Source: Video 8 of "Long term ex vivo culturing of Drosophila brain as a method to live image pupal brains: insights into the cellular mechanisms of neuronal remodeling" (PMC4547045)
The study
The authors dissect Drosophila brains from early pupae, keep them in culture medium containing ecdysone, and film mushroom body γ neurons during the period of metamorphic remodeling.

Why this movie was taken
It is part of the imaging at up to single-cell resolution. A small MARCM clone of γ neurons expresses the membrane marker mCD8-GFP under GMR82G02-Gal4; the greyscale signal shows neuronal membrane. The text matches this movie to a two-cell clone, although one figure legend cites the movie numbers differently. No mutation or drug treatment is stated. γ neurons at this stage have axons with a dorsal and a medial branch. Single panel, two-photon z-stack projections. The title card gives dissection at 6.5 h after puparium formation, 8 h of imaging, one z-stack every 10 min; the printed clock is time in culture (h:min). Signal is weak and background high in such clones. No scale bar is visible in the frames supplied.

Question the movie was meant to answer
What happens, if anything, to individual γ axons and their branches over time in a cultured pupal brain, where and when?

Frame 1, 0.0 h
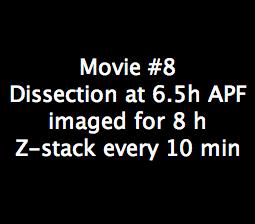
Mushroom body γ neurons are the cells under study, at the age when they dismantle their larval wiring. Each cell bears dendrites near its cell body and sends one axon through the peduncle, where it splits into a dorsal and a medial branch. In intact pupae, ecdysone acting through the receptor EcR-B1, whose expression is raised by TGF-β signalling, starts a cell-intrinsic pruning program. Microtubules break down, both axon branches and the dendrites fragment locally, and astrocytes engulf the debris, while the peduncle axon and cell body survive (PMC3897647). The axon later regrows an adult medial branch, so larval connections go without killing the neuron.

The experiment asks whether that program runs in an explanted brain supplied with ecdysone, and how it unfolds in single axons. Because only about two cells carry mCD8-GFP, a gap in a branch could be seen rather than hidden by neighbours, although in so faint a clone a gap could also be lost signal.

This opening frame is a title card, so it shows no neuron and the starting state cannot yet be judged. Dissection at 6.5 h APF plus 8 h of imaging reaches nominally about 14.5 h APF. In vivo, pruning is first evident at about 4–6 h APF and is completed by 16–18 h (PMC9984194, PMC3897647), so these neurons may already be starting to prune and would normally be well advanced by the end, though culture may slow this.

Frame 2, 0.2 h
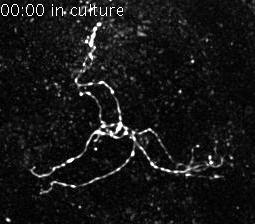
At the start of culture, the two γ neurons still hold most of their larval arbor, so dismantling is at most just beginning. mCD8-GFP traces largely continuous membrane through six long processes meeting at a central junction, as expected if each of two cells contributes an axon shaft, a dorsal branch and a medial branch. The beaded upper pair is probably the dorsal branches. The pair that reconverges on a field of fine, curled twigs is probably the two axon shafts running back to their dendrites in the calyx, because in a larger clone from the same study the dendrites form just such a fine tuft on the side opposite the medial lobe. The smoother pair without twigs would then be the medial branches.

Swellings already dot many stretches, but they may be normal larval boutons, and single-frame beading cannot establish that pruning has started. One upper branch reaches a bulb just short of the beaded bundle, and the thinner of the two shafts fades along its course. These could be early breaks or membrane too dim to detect. With the clock at 00:00, this is the baseline, not a change.

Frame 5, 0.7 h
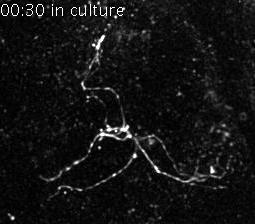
One of the two probable dorsal branches is becoming the first candidate for local breakdown. The shorter one thins progressively over about 20 minutes until, at 00:30, mCD8-GFP is nearly absent from its middle, while a stub remains at the junction and a faint piece persists farther out. Loss from the middle, with both sides still present, fits local severing better than retraction from the tip. The membrane may instead be a thin tether below detection: labelling has weakened in many processes, and a small gap in the neighbouring dorsal branch at 00:10 was bridged again by 00:20.

That neighbour stays connected to its beaded distal bundle, and its swellings look less pronounced, so the arbor is not swelling uniformly before breakage. The two branches may therefore differ in timing, probably through local cytoskeletal loss, which this marker cannot show. The thin lateral branch I suspected of breaking can now be followed to the twig-bearing bundle, so its earlier gap was probably just dim membrane.

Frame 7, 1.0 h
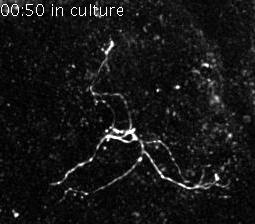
The two γ neurons keep their main branches, and the shorter probable dorsal branch, my candidate for severing, is not shown to be cut. At 00:50 a faint mCD8-GFP thread runs again from the junction through its former gap to the beaded outer piece. Regrowth and rejoining within 20 minutes is unlikely, so the 00:30 gap was most likely membrane too thin or dim to detect. That corrects my earlier reading: the branch is thin, but still connected.

Finer terminal processes are now the better candidates for early loss. In the twig field that is probably the dendrites, a slender twig on the far side loses signal along its middle, leaving a short isolated piece near its end. One of two fine strands leading to the distal dorsal bundle also fades to a side stub. γ neurons prune dendrites as well as axon branches in intact pupae, so breakdown could begin in such thin twigs, but given the false gap just seen, these losses need to persist before they count as pruning.

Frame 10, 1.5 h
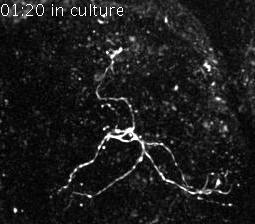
The two γ neurons keep all their main branches, and the shorter probable dorsal branch only seems to break. Its thin thread is continuous to 01:00, looks beaded by 01:10 and is hard to follow through the middle by 01:20, between a stub at the junction and a beaded outer piece. Its dimmest stretch is about as bright at 01:20 as at 01:10, and no dimmer than at 01:00. What has risen is the tissue background around it, so a faint intact thread sinking into haze explains the gap at least as well as severing does.

The other main branches stay connected. Small beads now stand out along the longer dorsal branch, which may be early varicosities or simply better signal.

The slender twig at the probable dendrites can be traced again as a dotted thread to its end, so I was wrong to treat its earlier gap as likely loss.

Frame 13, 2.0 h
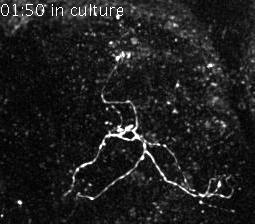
The shorter probable dorsal branch is still attached, so neither γ neuron has clearly begun cutting a main branch. A fine mCD8-GFP thread is traceable between the junction and the beaded outer piece at 01:30 and grows clearer through 01:50. Repeated loss and recovery along the same path suggests a neurite near the detection limit, since severing should be permanent. Its thinness may still mark a weak point, but this movie has not shown that.

Both dorsal branches have also flattened toward the junction: the loop of the longer one stands about a third lower than at 00:00, and the shorter one has lost a similar share. The two change together while the crosswise stretch keeps its length, so the tissue is probably tilting or deforming rather than each axon retracting.

At the far end of the longer branch, the elongated terminal mass resolves into separate beads by 01:50, while the stretch leading to it dims and a side strand drops out. This could be the first breakup of a terminal, or boutons shifting with a dimmer link between them; persistence will decide.

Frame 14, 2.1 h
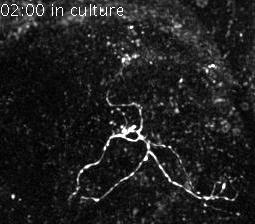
The longer probable dorsal branch now has the most interesting candidate break, in its outer half. At 01:50 a thin but continuous membrane thread linked its bend to the terminal beads. By 02:00 mCD8-GFP ends just past the bend and only faint specks lead on to the beads, which stay in place relative to the branch. Loss between two retained pieces would suit local severing, and it falls on the stretch that was already dimming. However, the whole arbor has shifted and the surrounding tissue looks different, so this stretch may have moved partly out of the imaged volume. The earlier false gaps also argue for waiting.

The shorter dorsal branch stays joined by its fine thread, and the other main branches remain continuous. A swelling just beyond the lower fork looks rounder, and brighter and dimmer stretches alternate along its branch. That could be early varicosity formation, but the change is small.

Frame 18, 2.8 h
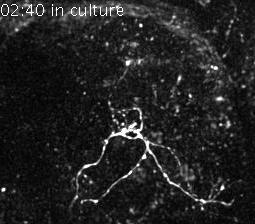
The two γ neurons still keep their main axon branches, while their fine twigs, probably dendrites, begin to disappear. After about two hours with little net change, the membrane area covered by the twig field falls by roughly half between 02:10 and 02:40, although the shaft leading to it stays as bright. The slender lower twig is untraceable from 02:20, leaving a bead at its base, and the curled twigs shorten. Pruning of dendrites would explain this, and γ dendrites begin fragmenting at about the same age as the axon branches in vivo (PMC3897647). Twigs tilting out of the imaged volume remain possible.

The outer dorsal gap I flagged at 02:00 was not a cut: a thin mCD8-GFP thread again links the bend to the terminal beads through 02:30, fading in part only at 02:40. The crosswise stretch below it drops out at 02:10, returns, and is now thinner and more beaded. The dorsal loop keeps flattening, and the shorter dorsal branch shows mainly as separate beads.

At 02:40 the thinner shaft loses its outer half just where a hazy, lumpy body has appeared. That could be a cell at the axon or background; the shaft has faded and recovered before, so it does not count as severed.

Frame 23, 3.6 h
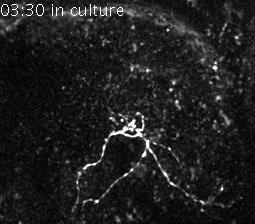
Two kinds of neurite are now being lost together: the probable dendritic twigs and the outer half of the longer probable dorsal branch. The twig field, already halved, loses nearly all its bright membrane by 03:30, leaving a bead on a fading stalk and short stumps, while the shaft leading to it is undimmed. General dimming therefore explains the loss poorly, and dendrite pruning is the likeliest cause.

In the longer dorsal branch, the thread from its bend to the terminal beads thins to specks by 03:00 and cannot be followed from 03:10 to 03:30, while dimmer beads persist where the terminal was. This gap outlasts most earlier false ones. Local severing that strands the terminal is plausible, but mCD8-GFP cannot rule out a very thin tether.

The crosswise stretch nearer the junction becomes beaded, and the loop drops to less than a third of its starting height. Most of that flattening came earlier and involves both dorsal branches, so tilting or sagging tissue probably causes it, and it could also hide part of the outer branch. The shorter dorsal branch remains scattered beads.

The two probable medial branches stay continuous. The thinner shaft fades and partly recovers beside the hazy body, so it still does not count as cut.

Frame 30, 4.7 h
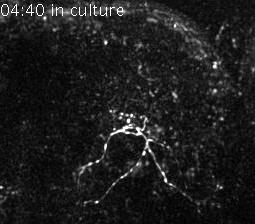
The dorsal part of the arbor is now fragmenting in place, the clearest sign so far that axon pruning proceeds in culture. The crosswise stretch of the longer dorsal branch is still partly joined at 03:50. From 04:10 it becomes rounder, separated beads, and by 04:40 a row of them stands apart from a shortened, thinned stub near the junction. The loop has stopped flattening by 04:00, yet beading continues, so tilt does not explain it. Beads left along the old path fit local breakdown better than tip retraction. Cytoskeletal collapse probably underlies it, though mCD8-GFP shows only membrane.

Farther out, the terminal and shorter-branch beads dim to scattered, uncertain specks, perhaps cleared debris. At the probable dendrites the last twigs are reduced to isolated beads beyond the fork of the shaft, and do not return.

The thinner shaft cannot be followed through its outer half from 04:20 to 04:40, but it has vanished and reappeared before. The arched medial branch dims along its downturned far end, which could be early medial breakdown or membrane leaving the imaged volume; the straighter medial branch stays continuous.

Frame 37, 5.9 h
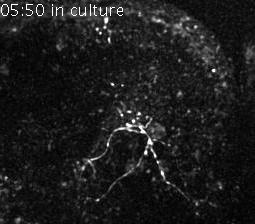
The longer dorsal branch stays broken. Through 05:50, separated mCD8-GFP beads sit beside a short stub that has not regrown toward them, so this gap, unlike the earlier false ones, lasts more than an hour. The beads shift relative to one another but are not clearly cleared. Engulfment is probably slower here than fragmentation, though membrane label cannot show glia. A hazy rounded body beside the stub, faint since about 04:00, grows more distinct. It could be a cell taking up debris, or simply background.

The thinner shaft is traceable through its outer half again at 04:50–05:00 and at 05:40, so it was dim rather than severed, although at 05:50 only the inner part shows. The thicker shaft remains connected as far as its fork, as expected if the peduncle axon is spared while the dendrites beyond it are lost.

The arched medial branch changes shape at its far end, from a tapering tail to a compact tuft by 05:30 and a fork by 05:50. If this is a medial axon tip, its tail has probably begun to break up or retract, but fine processes entering the imaged volume would look similar. The rest of both medial branches stays continuous, so firm axon breakdown is still dorsal.

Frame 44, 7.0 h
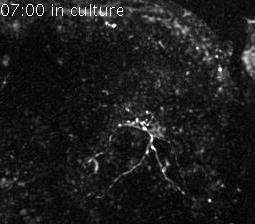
Breakdown now appears to reach a medial branch. The arched branch, probably one of the two medial axons, thins from 06:30 and at 07:00 shows gaps along its arch, with an outer piece still in place and a bright stretch still joined to the junction. Its signal has dropped by nearly half since 06:00, far more than the shaft's. Loss between two retained pieces fits local fragmentation, as in the dorsal branch hours before, but a further frame is needed to exclude another detection gap. The straighter medial branch stays continuous.

The longer dorsal branch keeps breaking down, with no regrowth from its stub. The stub curls into a small loop by 06:00–06:10, holds that form to 06:50, and by 07:00 is hard to separate from a tight cluster of beads. The outlying beads become fewer and dimmer, as slow clearance would predict, though drifting or dimming beads would look the same. The hazy body beside them persists and brightens, without showing mCD8-GFP uptake.

The thicker shaft still reaches its fork at 06:40 but ends short of it by 06:50–07:00, leaving an isolated spot beyond. Because the peduncle axon normally survives, weakening signal or tilt out of the volume is as likely as degeneration. The thinner shaft is traceable again at 06:50, so it remains uncut.

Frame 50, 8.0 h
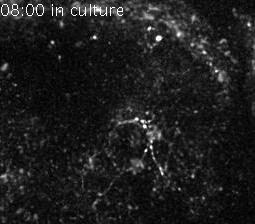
Medial breakdown now joins the nearly finished dorsal breakdown. The arched medial branch is interrupted from 07:10, leaving a bright, blunt-ended stretch attached to the junction, while its outer part breaks into specks that by 07:40–08:00 are hard to tell from background. Its signal has halved since 05:50, whereas the shaft near the junction has dimmed only slightly, so weakening label alone explains this poorly. Local fragmentation of a medial axon is the likeliest reading, though loss from the imaged volume cannot be excluded.

The straighter medial branch is interrupted near the junction, where a hazy body beside it, faint since the early hours, becomes conspicuous from 07:10. Its outer length persists as a thin thread. The body could be a cell or background.

The curled dorsal stub stays distinguishable from the beads beside it through 07:50, so it was not lost into the cluster at 07:00. It does not regrow, and fewer outlying beads remain by 08:00, consistent with debris clearance.

The thicker shaft becomes a row of bright beads near the junction. Its outer end drops out at 07:40, returns at 07:50 and is missing again at 08:00, so it is not shown to be severed. The thinner shaft is barely traceable after 07:20. Shaft beading departs from the usual sparing of the peduncle and may reflect failing signal or poor health.

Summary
In intact pupae, γ neurons answer ecdysone by breaking down their larval axon branches and dendrites locally while the cell body and peduncle axon survive for regrowth. Here, two mCD8-GFP-labelled neurons began with nearly continuous arbors. For the first two hours, gaps in thin branches came and went along the same paths; the shorter dorsal branch was lost to view at 00:30 but traceable at 00:50, so these were probably detection failures.

The first sustained loss was in the field of fine twigs, probably the dendrites: it held until about 02:20, halved by 02:40 and was nearly gone by 03:30, while the shaft leading to it stayed bright. The outer half of the longer, probably dorsal, branch could not be followed from 03:10, and its inner crosswise stretch became separated beads from 04:10 to 04:40, leaving a stub that did not regrow. The arched, probably medial, branch changed at its tip from about 04:30–05:50 and broke along its length from 07:00. Meanwhile the dorsal loop flattened to less than a third of its height by 03:30, probably by tissue tilt. Cytoskeletal collapse and glial clearance are inferred, since only membrane was labelled.

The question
The movie answers partly. At least one probable dorsal branch fragments in an explanted brain: it is continuous to its terminal beads at 02:30, joined only up to its bend at 03:10–03:30, and a row of beads beside a short stub at 04:40. Beads left along the former path, and beading that continues after the flattening stops, favour local fragmentation over tip retraction or tilt. A medial branch probably follows about three hours later: the arched branch halves in signal between 05:50 and 08:00 while the shaft dims only slightly. That late loss is less certain, because axons may leave the imaged volume or sicken. Branch identities rest on comparison with a larger clone from the same study, and without an untreated comparison the movie cannot show that ecdysone caused the loss.

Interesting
1. Breakdown had an order: twigs from about 02:20, the dorsal branch from 03:10, the arched medial branch from 07:00. Dendrites, dorsal and medial branches may have separate local triggers or differ in calibre. Confidence in the order is moderate, with one clone. Filming many single-cell clones with microtubule and calcium reporters would test it.

2. Hazy bodies sat at sites of loss: on the thinner shaft at 02:40–03:20, beside the dorsal stub from about 04:00, and along the straighter medial branch, faintly from early on and conspicuously from 07:10. They could be glia or other cells at sites of breakdown, or background. Confidence is low. Labelling astrocytes in a second channel, and blocking engulfment by draper knockdown, would test whether they take up debris.

3. The shafts also weakened late: the thicker one became beaded near the junction and lost its outer end after 06:50. Peduncle axons normally survive pruning, so this may be tilt, bleached membrane or unhealthy axons. Confidence in any one is low. Tracing each process to its cell body, with a stable second membrane marker and a viability dye, would distinguish them.

